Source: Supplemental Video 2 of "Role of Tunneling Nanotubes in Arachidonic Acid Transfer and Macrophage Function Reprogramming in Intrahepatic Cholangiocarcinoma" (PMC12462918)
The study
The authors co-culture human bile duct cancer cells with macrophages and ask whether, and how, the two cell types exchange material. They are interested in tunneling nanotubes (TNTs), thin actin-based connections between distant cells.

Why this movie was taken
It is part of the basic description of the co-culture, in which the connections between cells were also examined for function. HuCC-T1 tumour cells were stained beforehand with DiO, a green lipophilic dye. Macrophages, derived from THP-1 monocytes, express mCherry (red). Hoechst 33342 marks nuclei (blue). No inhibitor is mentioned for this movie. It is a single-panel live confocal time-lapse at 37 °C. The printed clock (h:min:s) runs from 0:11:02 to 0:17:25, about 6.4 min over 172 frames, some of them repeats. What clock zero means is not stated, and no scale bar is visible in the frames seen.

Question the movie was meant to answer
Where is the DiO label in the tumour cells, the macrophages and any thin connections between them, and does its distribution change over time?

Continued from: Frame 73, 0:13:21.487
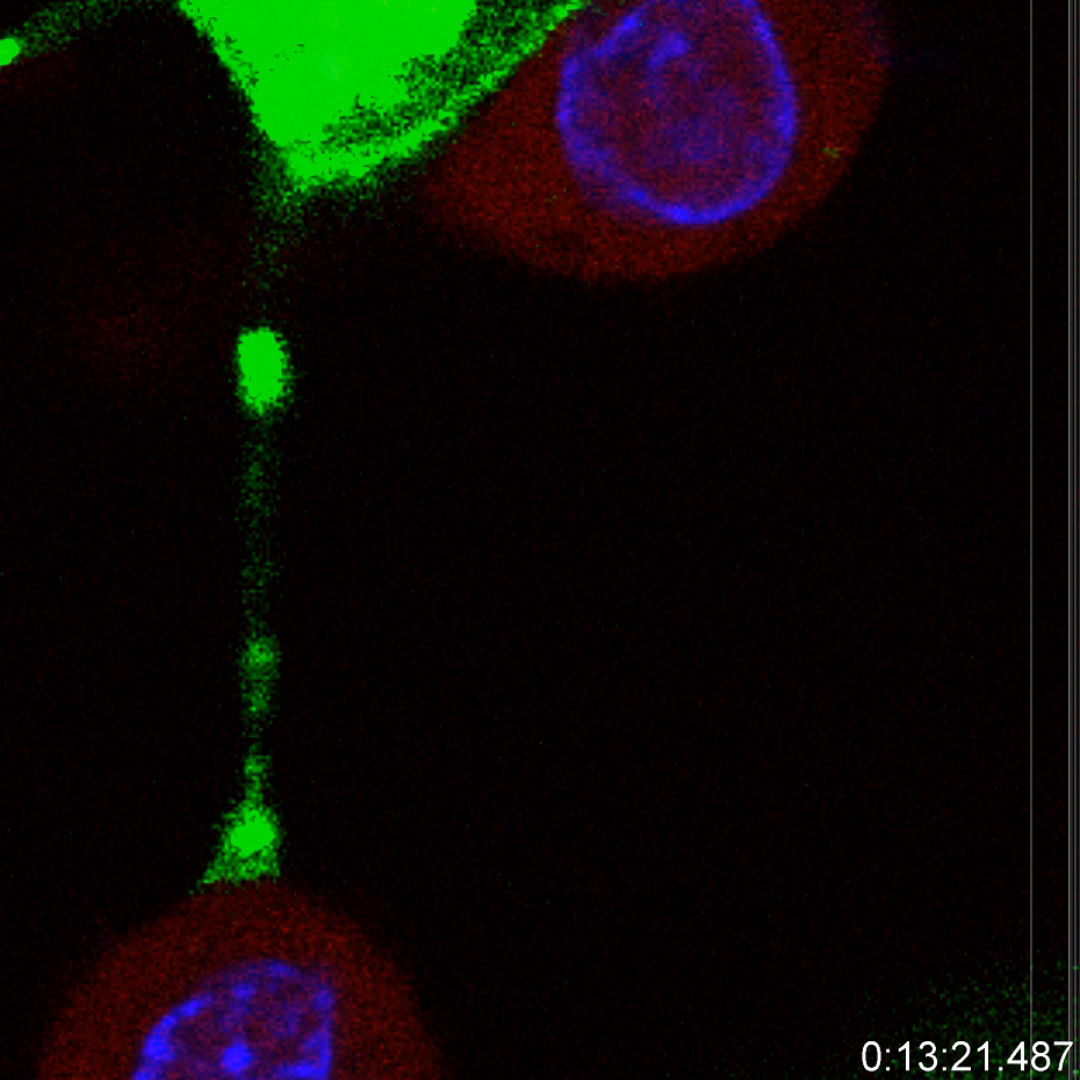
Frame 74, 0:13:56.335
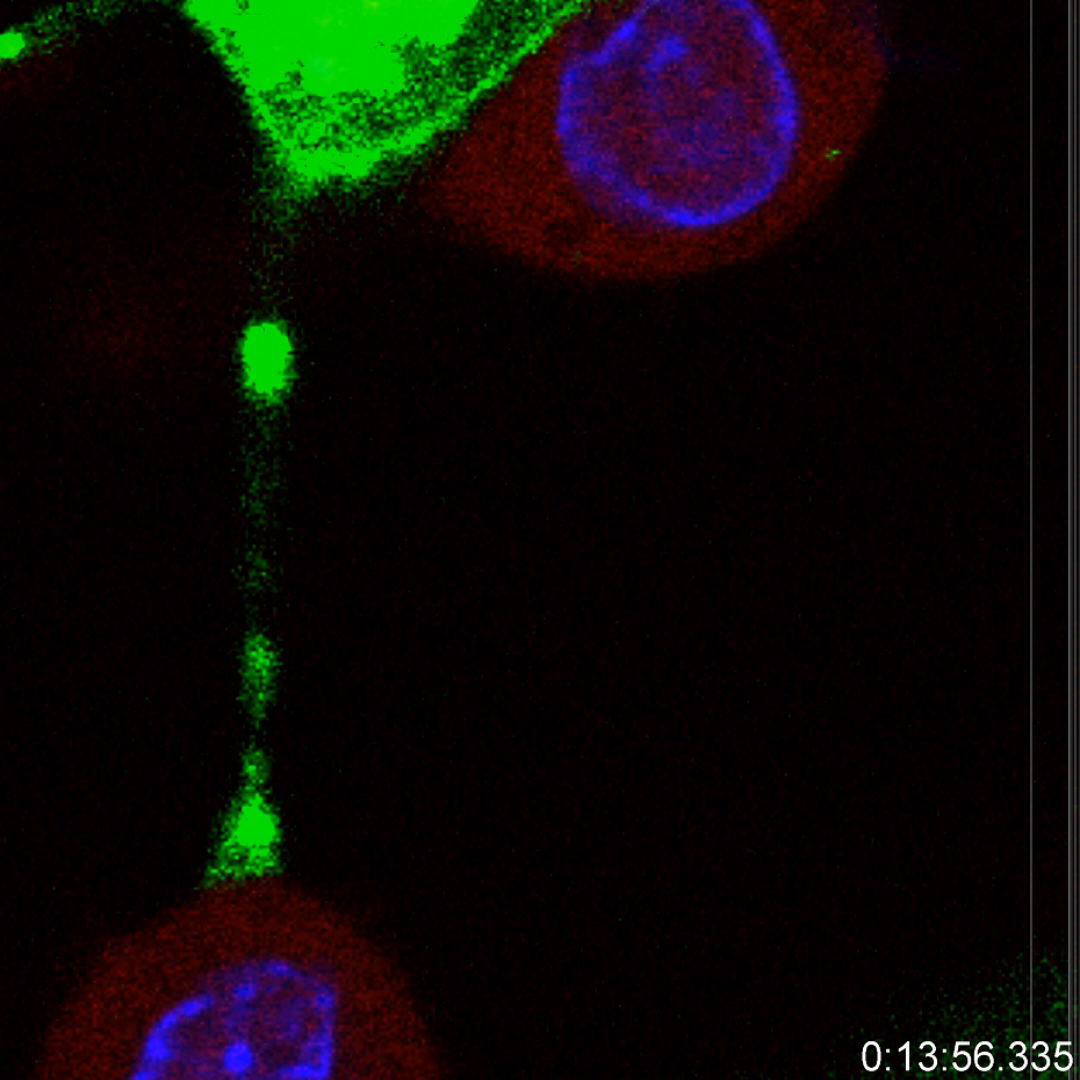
The connection still delivers no visible membrane to the distant macrophage; its small movements run, if anything, back toward the tumour cell. Over this 35 s, the large DiO-rich swelling shifts about a tenth of its length that way, and the foot's bright core tapers in the same direction while its base stays on the macrophage. Tension or flexing of the tube could pull both, but the swelling between them lengthens without a clear matching shift, so local membrane rearrangement remains possible. DiO still ends at the macrophage's edge.

The tumour cell's DiO-rich membranes are patchy again above the base of the process. This return fits a slight focus change better than net membrane export. The adjacent macrophage's DiO speck stays in place but looks brighter and more compact, consistent with a slow or tethered compartment. A second, much dimmer speck now lies near that cell's free edge, beside an mCherry-poor hollow that is probably a vacuole. It could be another endosome holding tumour membrane, although a single dim sighting cannot show when it arrived.

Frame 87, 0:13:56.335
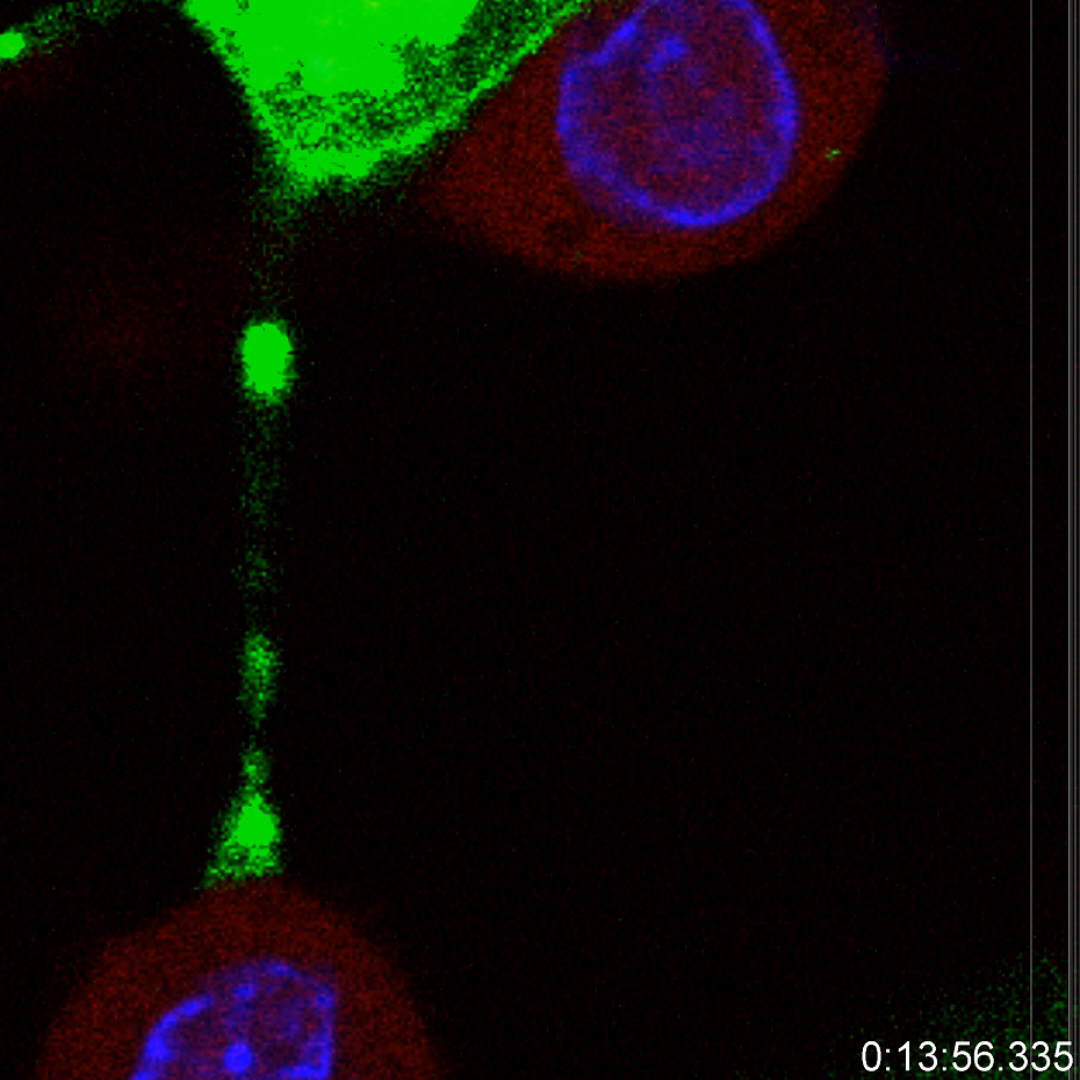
The cells have not advanced in time: the clock still reads 0:13:56.335, and the tumour cell, its process and both macrophages are the same recorded moment shown again. The slight backward shift of the large swelling, the tapered foot and the DiO boundary at the distant macrophage's edge therefore gain no support from being seen twice. Whether the tube is under tension, or membrane is only rearranging locally, has to wait for the next new time point.

The evidence now covers six distinct time points over about 174 s. Across them, the tumour cell keeps a persistent membrane link whose large swelling has made no net progress toward the macrophage, and DiO does not visibly build up beyond the foot. This argues against steady bulk delivery of labelled membrane in this plane, but not against rare, dim or brief transfer, or passage of unlabelled cargo.

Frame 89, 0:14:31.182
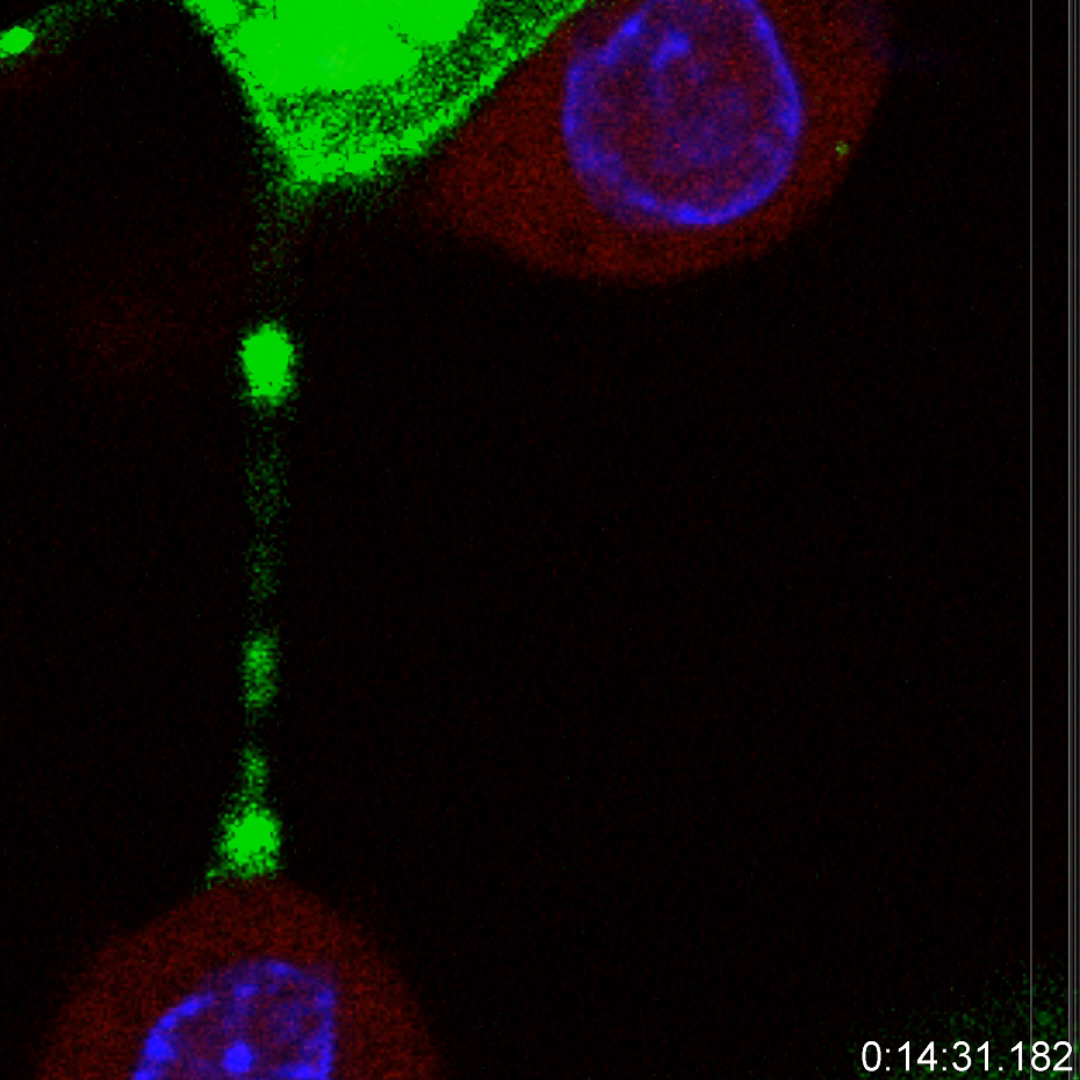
The connection's backward drift did not continue over this interval, so part of it was a fluctuation and not steady flow toward either cell. Over this 35 s, the foot's DiO-rich core rounds up again and settles closer to the distant macrophage, while the large swelling moves back by a small fraction of its length. This weakens the suggestion of a sustained pull toward the tumour cell. Fluctuating tension or local lipid rearrangement is more likely, though slight refocusing could contribute.

The small swelling farther from the macrophage holds its place. The one beside the foot also stays put, with the DiO-poor stretch between the two as faint as before. The foot's flared base has thinned on one side, so its membrane has changed shape or left the focal plane, with no matching DiO gain inside the macrophage.

The adjacent macrophage's speck shifts slightly outward as its nucleus moves a little the same way, so part of that displacement may be whole-cell movement rather than vesicle transport.

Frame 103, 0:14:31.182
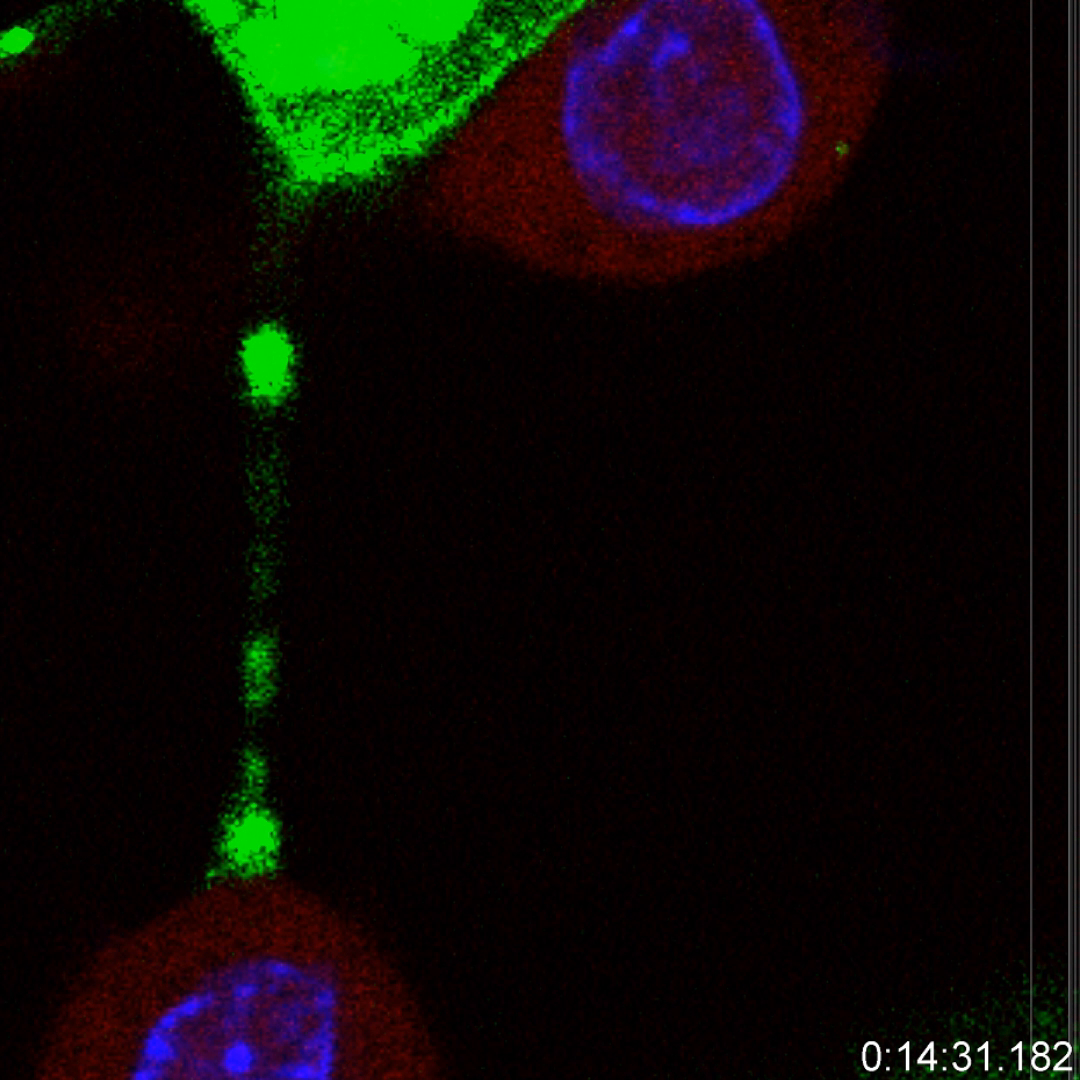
The cells have not advanced in time: the clock still reads 0:14:31.182, and the tumour cell, its process and both macrophages are the same recorded moment shown again. The rounded foot and the slightly shifted large swelling therefore add no support for an oscillating membrane.

The evidence remains seven distinct time points over about 209 s, with DiO stopping at the distant macrophage's edge in all of them and no DiO-bright rim on either side of the foot. In other cells, a plasma membrane lipid spreads at about 0.3 to 0.4 µm²/s over longer distances (PMC12597221), which gives on the order of 10 µm in this time. If the two plasma membranes were freely continuous, some DiO should have crossed even without motors. The persistent boundary thus leans toward a closed contact or a barrier to lipid mixing, and TNT-like links of immune cells had not been shown to be open-ended when neuronal ones were (PMC6341166). It is not proof, because a narrow tube passes little lipid, which could dilute below detection over the macrophage's surface.

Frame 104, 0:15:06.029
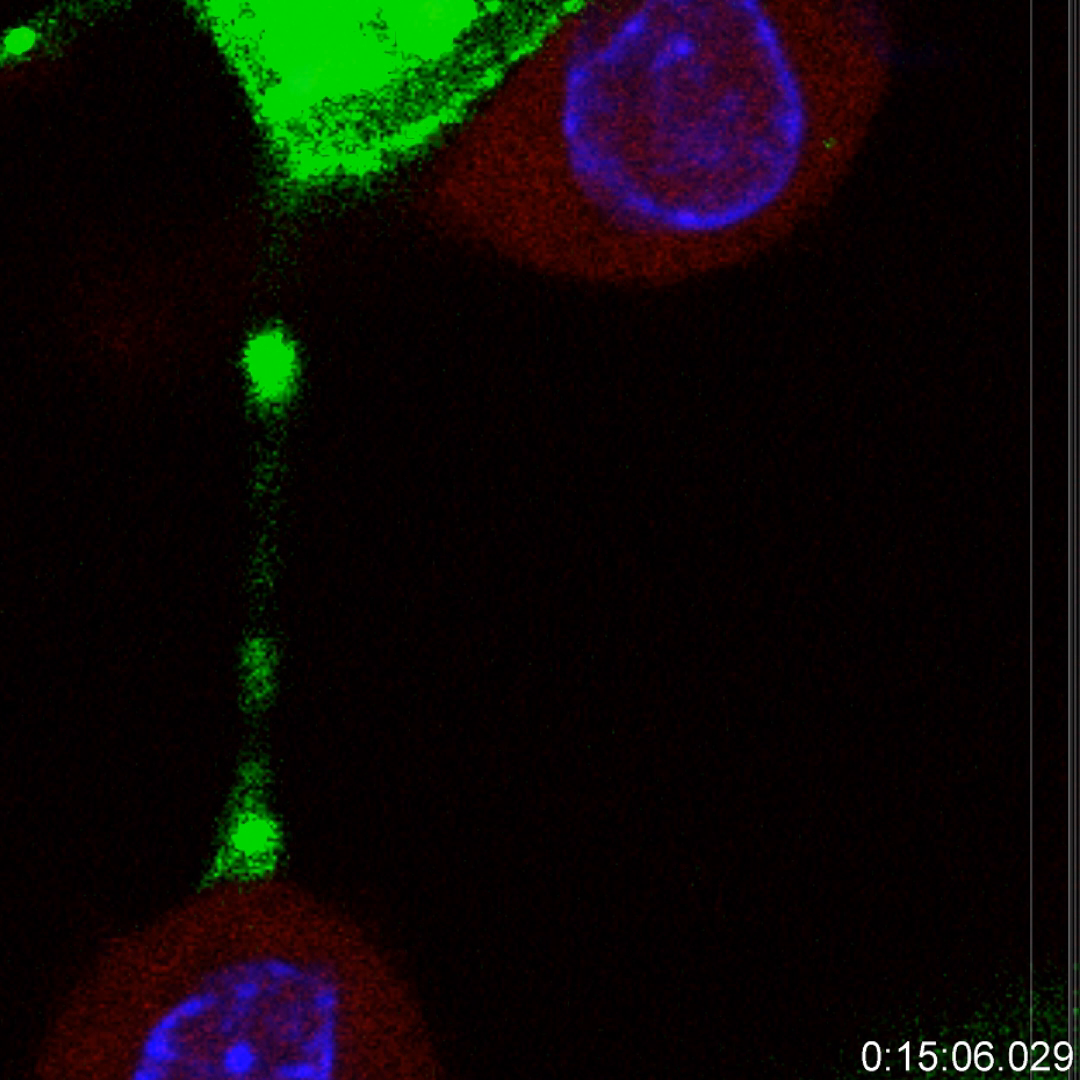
The foot of the connection is reshaping its membrane against the distant macrophage, with no plain transfer. Over this 35 s, its DiO-rich core shrinks while the flared skirt that had thinned on one side partly fills in again, and the stretch just above becomes broader and more diffuse. Because the core weakens as the skirt strengthens, the foot is probably redistributing membrane locally, although a small tilt through the focal plane could do the same. DiO still ends abruptly at the macrophage's edge. Beneath the foot, about halfway to the nucleus, a pinpoint of signal now rises just above the cytoplasm's noise. It could be a small DiO-labelled endosome, but it is too dim to tell from a chance cluster.

The large swelling makes no progress toward the macrophage through about 244 s and eight distinct time points, so tethering or jamming remains the likeliest reading.

In the adjacent macrophage, the dim DiO speck moves inward while the nucleus does not follow. If it is the same object, this favours independent vesicle movement over a whole-cell shift.

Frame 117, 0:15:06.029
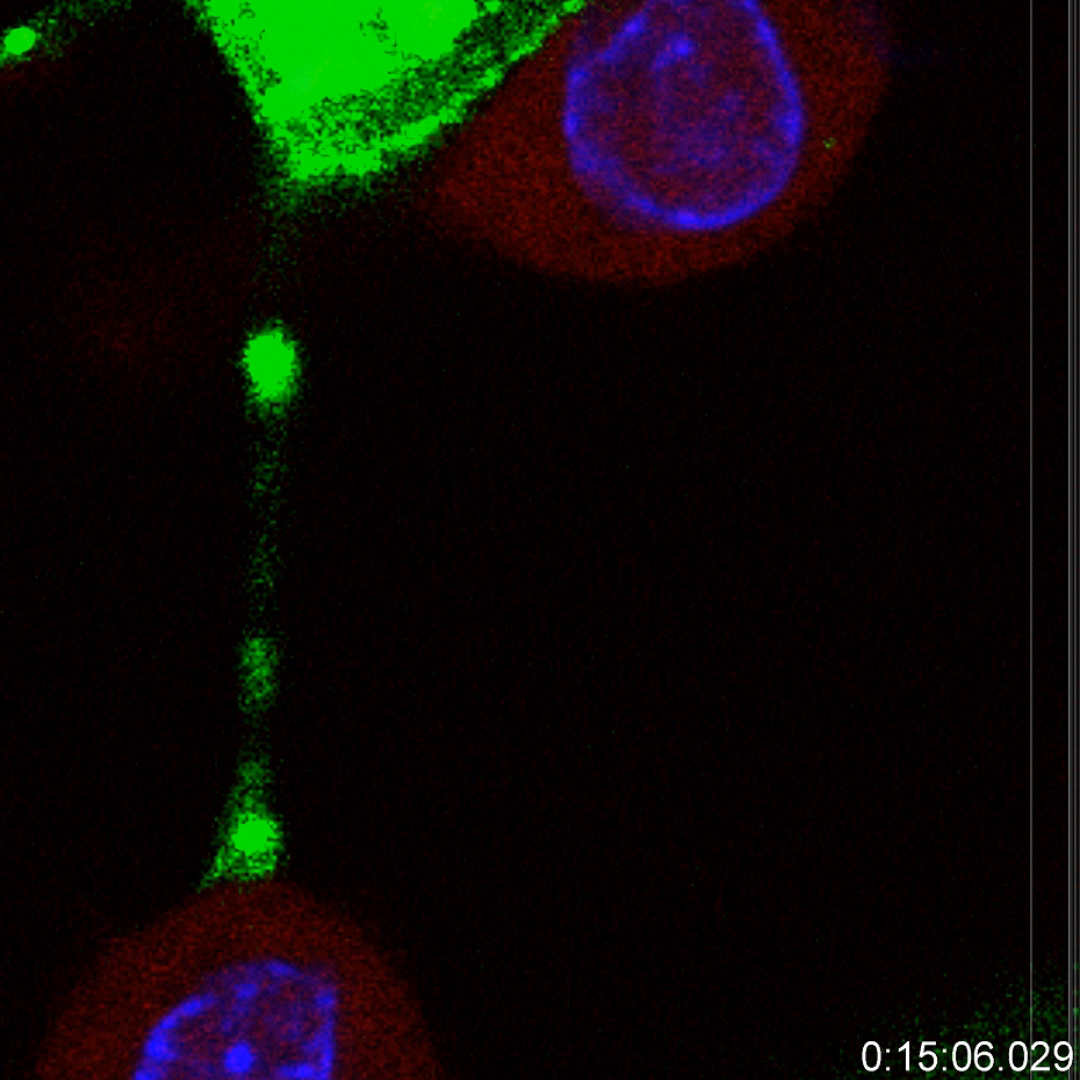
The cells have not advanced in time: the clock still reads 0:15:06.029, and the tumour cell, its process and both macrophages are the same recorded moment shown again. The filled-in skirt, the smaller foot core, the pinpoint beneath the foot and the adjacent macrophage's speck therefore gain no support, and that speck's independent movement still rests on a tiny, dim signal compared between two time points.

The eight distinct time points do bear on what the large swelling is. A patch of extra DiO in a smooth, continuous tube membrane should even out by lipid diffusion over about 244 s, yet the swelling stays far brighter than the thin tube beside it. It therefore probably holds extra membrane, either as enclosed vesicles or organelles, or as a stable bulge or fold of the tube itself. DiO alone cannot separate these, and the swelling is not seen to send any of it on to the distant macrophage.

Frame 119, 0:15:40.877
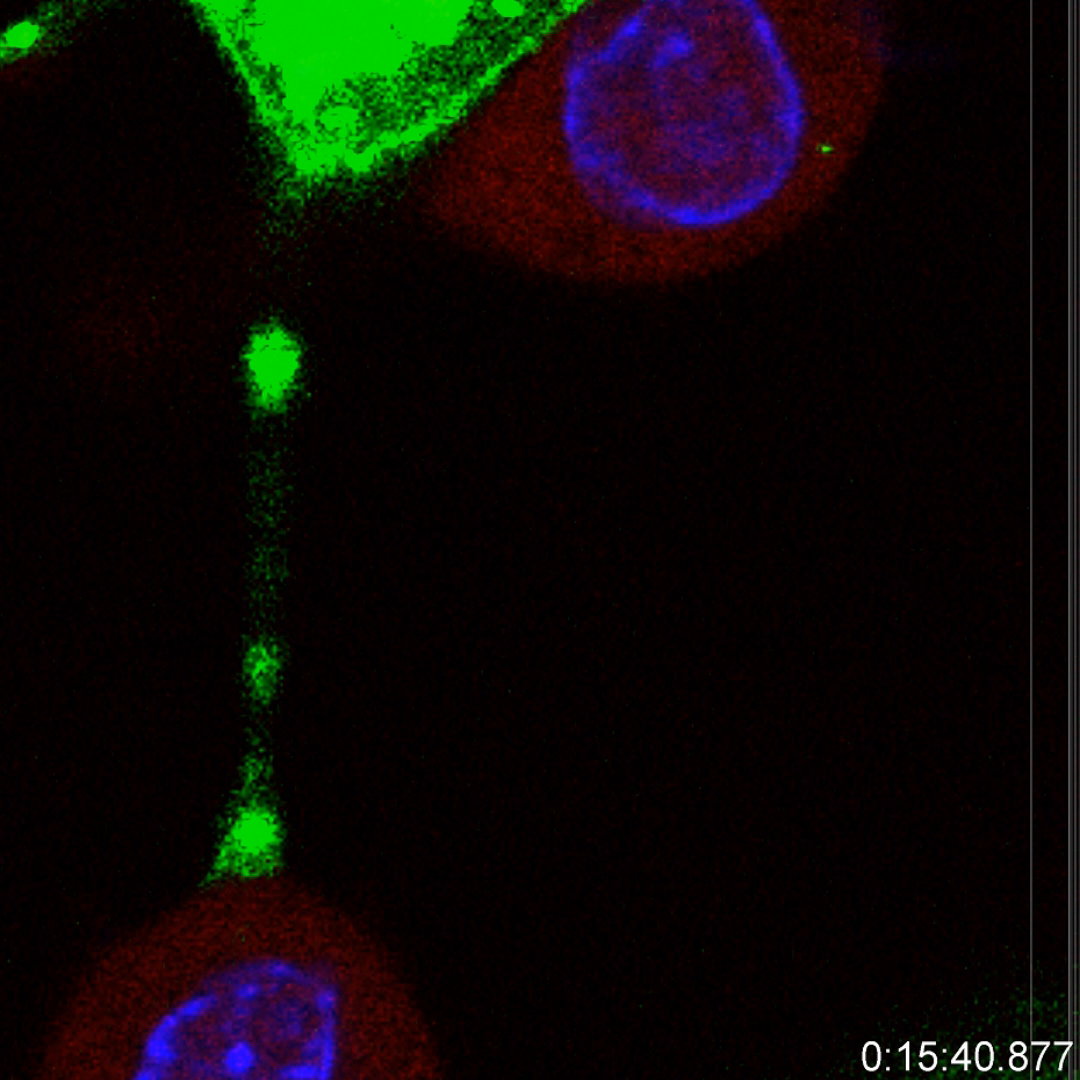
The tumour cell is rearranging membrane at the base of the process, while the connection itself stays quiet. Over this 35 s, the broad DiO-poor band inside the tumour cell's edge partly breaks up, leaving a brighter rim and a small ring-like outline above the base. The ring could be a large endosome or vacuole with DiO in its bounding membrane, but the saturated signal and a possible focus change make that tentative.

The distant macrophage again shows a faint DiO spot beneath the foot, about two thirds of the way to its nucleus and slightly larger than the pinpoint seen before. Two successive dim sightings in the same small area make a DiO-labelled compartment there more likely than noise, but neither shows it crossing from the foot.

The large swelling holds its place at a ninth distinct time point, about 279 s in, still much brighter than the faint tube on either side, as expected of tethered or jammed extra membrane. The small swelling beyond it is slightly more compact but has not advanced, and the foot barely changes.

In the adjacent macrophage, the speck is brighter but almost stationary, so its earlier inward movement did not continue. Brightening without growth fits refocusing better than fresh uptake.

